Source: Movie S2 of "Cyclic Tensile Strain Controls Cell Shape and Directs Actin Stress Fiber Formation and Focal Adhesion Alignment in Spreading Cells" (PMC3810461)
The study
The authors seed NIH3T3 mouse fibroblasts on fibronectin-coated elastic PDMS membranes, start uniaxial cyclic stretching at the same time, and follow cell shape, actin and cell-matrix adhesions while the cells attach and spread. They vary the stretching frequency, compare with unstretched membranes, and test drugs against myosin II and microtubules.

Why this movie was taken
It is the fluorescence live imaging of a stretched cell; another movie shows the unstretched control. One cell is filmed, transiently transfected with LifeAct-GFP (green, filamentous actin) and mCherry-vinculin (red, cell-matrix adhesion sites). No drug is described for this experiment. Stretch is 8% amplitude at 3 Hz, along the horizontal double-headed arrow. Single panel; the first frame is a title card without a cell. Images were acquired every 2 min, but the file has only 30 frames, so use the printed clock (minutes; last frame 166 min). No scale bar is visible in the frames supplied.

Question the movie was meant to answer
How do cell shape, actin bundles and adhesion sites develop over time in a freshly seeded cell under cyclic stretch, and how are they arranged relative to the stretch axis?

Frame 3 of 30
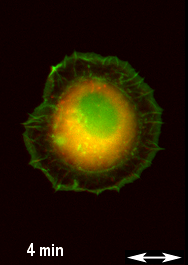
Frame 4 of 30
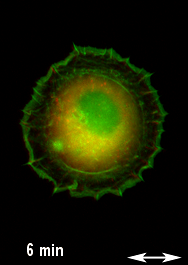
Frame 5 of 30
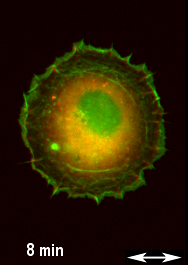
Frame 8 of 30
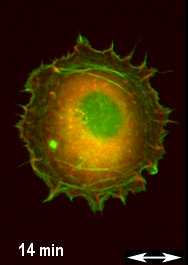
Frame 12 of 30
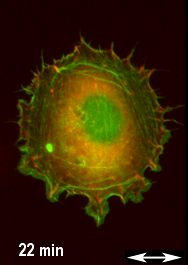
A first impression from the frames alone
Vinculin-free actin focus crosses the cross-stretch fibres, then travels along them against the drift of the nucleus. Seen: a diffuse spot at 4 min becomes compact by 8 min. It keeps its place for about 20 min while changing shape, moves inward to about 51 min, then shifts toward the upper end until about 126 min and stalls. The nucleus drifts the opposite way over part of that time. The focus broadens after about 76 min while nearby fibres stay sharp, and the fibres it passes show no obvious bending. Inference: it probably lies on or near the dorsal surface, as a ruffle or bleb remnant carried by dorsal cortical flow, and so may report a flow that the basal fibres do not show. An actin-coated vesicle or a LifeAct aggregate is also possible.

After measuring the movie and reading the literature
A bright actin knot climbs a spreading cell
In 1 of 1 filmed stretched fibroblasts, an actin-rich knot about two micrometres wide lasts at least 160 minutes and creeps from the cell's side to the nuclear shoulder while the nucleus drifts the other way; whether it lies on or inside the cell, what moves it, and whether stretch matters are all untested.

A fibroblast settling on a stretched membrane carries a compact, LifeAct-bright knot on its left flank. This is one knot in one cell. It is real: it is found in 28 of 28 frames from 4 to 166 min, a blind detector recovers the same track, and it is visible, unremarked, in the published panels of this cell. What it is, what moves it, and whether stretch matters are untested.

It drifts slightly outward until 26 min, pauses, then moves about 50 px (roughly 16 um, scale by eye) toward the upper nuclear shoulder by 126 min, where it stops. The nucleus meanwhile moves about 18 px toward the lower end, so most of the relative displacement is the knot's own.

Two parts of the first description need correction. The path is oblique, not first across the fibres and then along them: steps lie within about 10 degrees of the fibres at 34-41 and 86-126 min, with inward steps between. And the knot is not vinculin-enriched rather than vinculin-free: its red excess is about that of a ruffle and far below an adhesion, and vinculin streaks lie against it late. Shape changes cannot be weighed because the core is clipped.

The best clue to position is width. The knot is blurred beside the tall round body at 4-6 min, sharp over thin lamella, and blurred again from 56 min near the nucleus, while fibres in the same frames stay narrow. A body riding the upper surface would do this, but so would one inside thick cytoplasm, or one that disperses. A dorsal flow is not supported beyond this: the only other long-lived green-rich body in the cell, at the lower vacuole, moves the opposite way, and vacuoles above and below also part along the long axis.

I favour a cortical remnant of the rounded or early-spreading cell, about 45%. The same flank has a blebby, actin-bright notch at 2 min, but the knot cannot be traced to it. One of two fixed stretched cells in Fig. S3C has a larger F-actin blob with weak paxillin; its caption is missing. An internalised body with an actin coat, as described for midbodies, and a LifeAct clump remain open.

The one full unstretched cell has nothing comparable by the same detector, but one cell each way cannot tie the knot to stretch. The nearest paper opened reports F-actin poles of tumour cells that persist and relocate on attachment. What is left is a single long track with counter-movement to the nucleus: modest interest.

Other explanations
1. Internal actin-coated compartment (phagocytosed midbody, debris or transfection aggregate) moved to the perinuclear region: about 31%. For: size about 2 um, persistence, inward migration, end point beside the nucleus and a dark vacuole; actin-rimmed vacuoles exist in this very cell; PMC6639393 describes actin patches that correlate with movement of internalised midbodies. Against: no ring or hollow centre seen, though clipping could hide one.
2. LifeAct-GFP aggregate or probe-stabilised clump: about 17%. For: clipped, compact, long-lived, transient overexpression, single live cell. Against: a blob labelled F-actin in Fig. S3C, but its probe is not stated.
3. Basal or adhesion-linked actin node: about 5%. For: vinculin streaks next to it after 126 min. Against: it crosses basal fibres and broadens while they stay sharp.
4. Imaging artefact (drift, hot pixel, refocus): about 2%. Against: moves opposite to the nucleus, and is printed in the published panels.
Passive elongation of the cell as cause of the motion: partial contribution possible, since an upper vacuole shifts about 7 px up and the lower one about 14 px down. It does not explain all, because the knot starts below the nuclear centre and ends above it.

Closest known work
Nearest: PMC5830403 (opened, passages). Detached tumour cells keep one pole with ezrin, F-actin and folded membrane; after seeding it faces the substrate at 5 min and lies distally by 30 min, persisting throughout. Same: F-actin accumulation around attachment that persists and relocates. Differs: tumour cells, ezrin-defined pole, no stretch, no track past the nucleus. Left as new: one fibroblast track of about 160 min with counter-movement to the nucleus; identity with the pole is not shown.
PMC6639393 (opened, passages): internalised midbodies with dynamic actin patches that correlate with movement. Differs: HeLa, midbody marker.
PMC8043254 (opened, passages): dorsal actin cables and retrograde flow move the fibroblast nucleus. Differs: there actin and nucleus move together.
PMC5299216 (abstract opening only): beads on the lamellipodial surface of Swiss 3T3 cells carried rearward by actin.
PMC5708734 (abstract opening only): sub-micrometre cortical actin clusters seen by LifeAct and phalloidin.
PMC6397297 (abstract opening only): dose-dependent LifeAct artefacts, supporting rival 2.

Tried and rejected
Nuclear threshold segmentation gave jumping areas, replaced by an ellipse fit that still hits size limits in some early frames, so only net drift is used. Brightness and shape of the knot: clipped, rejected. A ring sharpness index mixed cytoplasm with fibres and itself dipped at 51-86 min, which alone would have suggested partial defocus; fibre widths do not agree with that and were used. A red spot as drift landmark failed because the detector switched spots. Other dorsal puncta: 5-20 min gaps make matching unsafe. Same-detector search in Movie S3: nothing comparable. Movie S1: no resolvable surface bodies in the three cells viewed. Searches on dorsal actin flow, actin foci under stretch, asters and phagocytic coats gave no matching travelling focus.

